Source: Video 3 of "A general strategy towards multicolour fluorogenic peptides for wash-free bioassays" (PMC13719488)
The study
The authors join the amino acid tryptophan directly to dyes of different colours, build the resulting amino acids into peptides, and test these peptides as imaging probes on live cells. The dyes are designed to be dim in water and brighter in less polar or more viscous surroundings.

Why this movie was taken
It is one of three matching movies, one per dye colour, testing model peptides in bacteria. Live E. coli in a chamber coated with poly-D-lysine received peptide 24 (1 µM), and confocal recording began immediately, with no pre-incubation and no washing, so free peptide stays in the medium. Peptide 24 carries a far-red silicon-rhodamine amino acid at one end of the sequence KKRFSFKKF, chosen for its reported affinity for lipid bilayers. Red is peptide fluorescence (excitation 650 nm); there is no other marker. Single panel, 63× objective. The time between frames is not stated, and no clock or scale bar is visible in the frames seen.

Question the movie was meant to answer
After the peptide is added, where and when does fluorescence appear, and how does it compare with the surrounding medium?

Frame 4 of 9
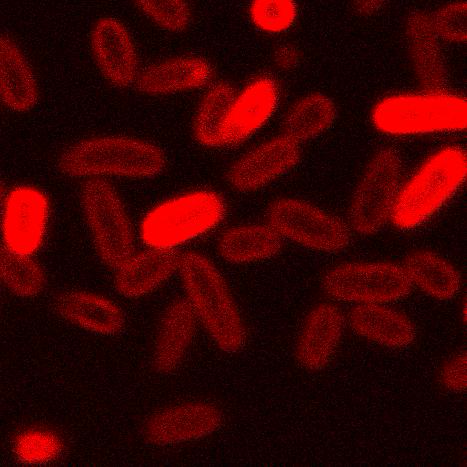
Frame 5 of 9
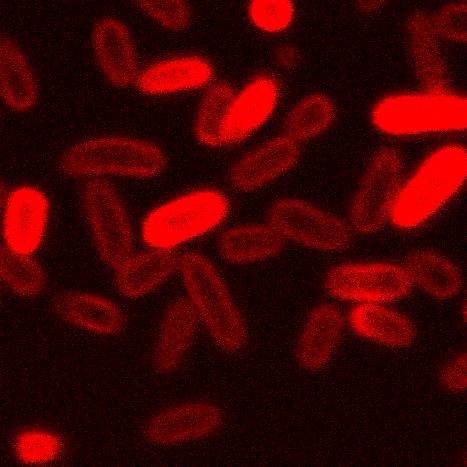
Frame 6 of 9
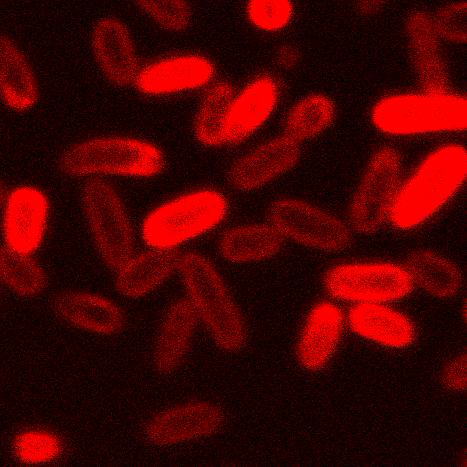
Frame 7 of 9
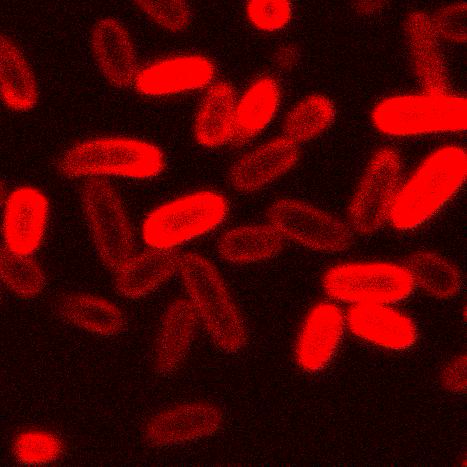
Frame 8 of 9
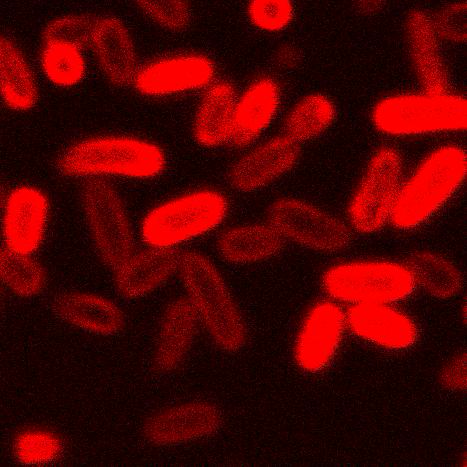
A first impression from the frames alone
Bulk uptake often begins at one pole, then spreads along the cell. Seen: several rods gain strong signal at a single pole while the rest of the cell still has a weak outline. In the upper rod and the long rod the signal then extends to the other end. Known: cardiolipin forms domains at poles, and old and new poles differ in wall age. Inference: a local breach site at one pole, perhaps the old pole or a recent division site. A tilted cell with one end nearer focus could mimic this in a single frame, but not the later advance along the long rod.

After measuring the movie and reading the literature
Peptide enters some bacteria at one end first
As a far-red membrane-seeking peptide floods E. coli cells one by one, 4 of 14 measured cells clearly brighten at one end before the rest, which resembles the local breaches already described for other antimicrobial peptides.

E. coli given peptide 24 first show a weak outline; single cells then jump to strong signal at different times while neighbours stay dim. Does the jump start at one end?

In 4 of 14 rods, clearly yes. The upper rod gains 26 units at its right end in frame 4 while the rest falls slightly, and is bright throughout in frame 5. The long rod brightens at its right end in frame 6; the bright region then extends from 0.63 of the length to 0.14 in one frame. A far-left rod and a lower-right rod behave alike. Control regions change by 2 ± 5 units, though their maximum is 20, so the two weakest cases exceed it only modestly.

The rest limit the claim. Three rods are graded, one of them patchy. Three are not one-ended: one starts mid-side, one rises at both ends, and one named by the first reader rises most in the middle. Four are bright throughout in their first bright frame. Where starts could be placed, they were not significantly nearer the ends than an even spread over the surface would give (0.59 against 0.50, p = 0.19, nine rods; p = 0.08 with a tenth). A local start is seen; a preference for poles is not shown.

Tilt is unlikely for the clearest rods, whose ends matched before onset. Scan timing would break the long rod top from bottom, not left from right. Neighbour contact may matter: two adjacent rods start together on facing sides.

With peptide 23, 3 of 11 axes start at one end. With the dimmer peptide 22 there was no clear case, on a weaker test.

The best reading is a local breach of the outer barrier, then spread along the cell. The barrier is inferred: there is no membrane or permeability marker. I looked for travel along the rim ahead of the interior and did not find it consistently: the centre gained as much as the edges in frames 5-6, less in 6-7. Cardiolipin, old poles and division sites are untested.

The source paper's text and Supplementary Fig. 27 report only wall staining and signal-to-noise. Fig. 3b was not supplied and remains unseen.

The nearest paper opened describes rhodamine-LL-37: a weak coat, a bright start at the septal region, and spread through the periplasm with dequenching. Another states that cecropin A opens the cytoplasmic membrane at one endcap. What remains new is a different short peptide and dye in overnight-grown cells: a new case of a known kind, of modest interest.

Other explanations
1. Start sites scattered over the surface with no pole preference: about 50-60%, compatible with a local breach. For: p = 0.19 over 9 rods, a mid-side start, and end caps form a large part of a short rod's area. Against: mean leans toward the ends (0.59).
2. Tilt or focus: under 10% for the long and lower-right rods. Ends matched just before onset (long rod f4 72/69/71; lower-right f4 70/67/61), and signal advanced later. It may contribute to the small right-hand rod, whose bright end was already brighter. No z-stack.
3. Line-scan timing: under 5%. Streaks on moving debris in f2 are horizontal, so a cell lighting up during a scan should break top-bottom; the horizontal long rod breaks left-right.
4. Contact with, or leakage from, a neighbour: about 20% for some cells. For: lower-right and horizontal rods start in the same frame on facing sides; one upper-group rod is bright on the side facing its neighbour. Against: the long rod's bright end has no touching neighbour. Not tested statistically.
5. Polar binding without a breach: about 15%. Against: the early outline has no lasting polar excess in the clear rods and the rise is abrupt. Not excluded, as nothing marks permeability.
6. Laser-assisted entry: cannot be excluded; there is no unexposed field.

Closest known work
Nearest opened: PMC5509375 (passages). Rhodamine-LL-37 on single E. coli gives a weak even coat, then a brighter band that begins at the septal region and spreads through the periplasm over 5-10 min, with dequenching on entry. Same: weak coat, local start, spread, dye turn-on. Differs: septum of dividing cells rather than one end; growing cells; other peptide.
PMC8880245 (passages): states that cecropin A permeabilizes the outer membrane at the septal region and the cytoplasmic membrane at one endcap (citing earlier work). Same: one-end start. Differs: leakage markers, not labelled peptide.
PMC6298785 (passages): dye-LL37 jumps into cells one at a time at varied times.
PMC5021996 (passages): FITC-CATH-2 stronger at septa.
PMC13420454 (passages): periplasm larger at one or both poles; peptide influx after permeabilization.
PMC11774018 (passages): LL37 on stationary cells; no one-end start in passages read.
Not readable: PMC3813965 (cecropin A, localized permeabilization) and PMC4733415; these may be closer still.
Left as new: only the peptide and dye, and a direct peptide signal starting at one end in 4 of 14 overnight-grown cells.

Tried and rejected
Withdrawn on re-check: 'about half of cells' (count is 4 of 14 clear, 7 of 14 with graded ones); 'rim leads the interior' (f5-f6 gains contradict it). Pole-versus-side test run, not significant. Tilt and line-scan timing checked and rejected for the clear rods. Watershed masks merged touching cells, so axes were placed by hand, not blind. The automatic score found no clear one-end start in peptide 22. No speed is given because the frame interval is not stated in the text. Searches gave no closer readable paper.

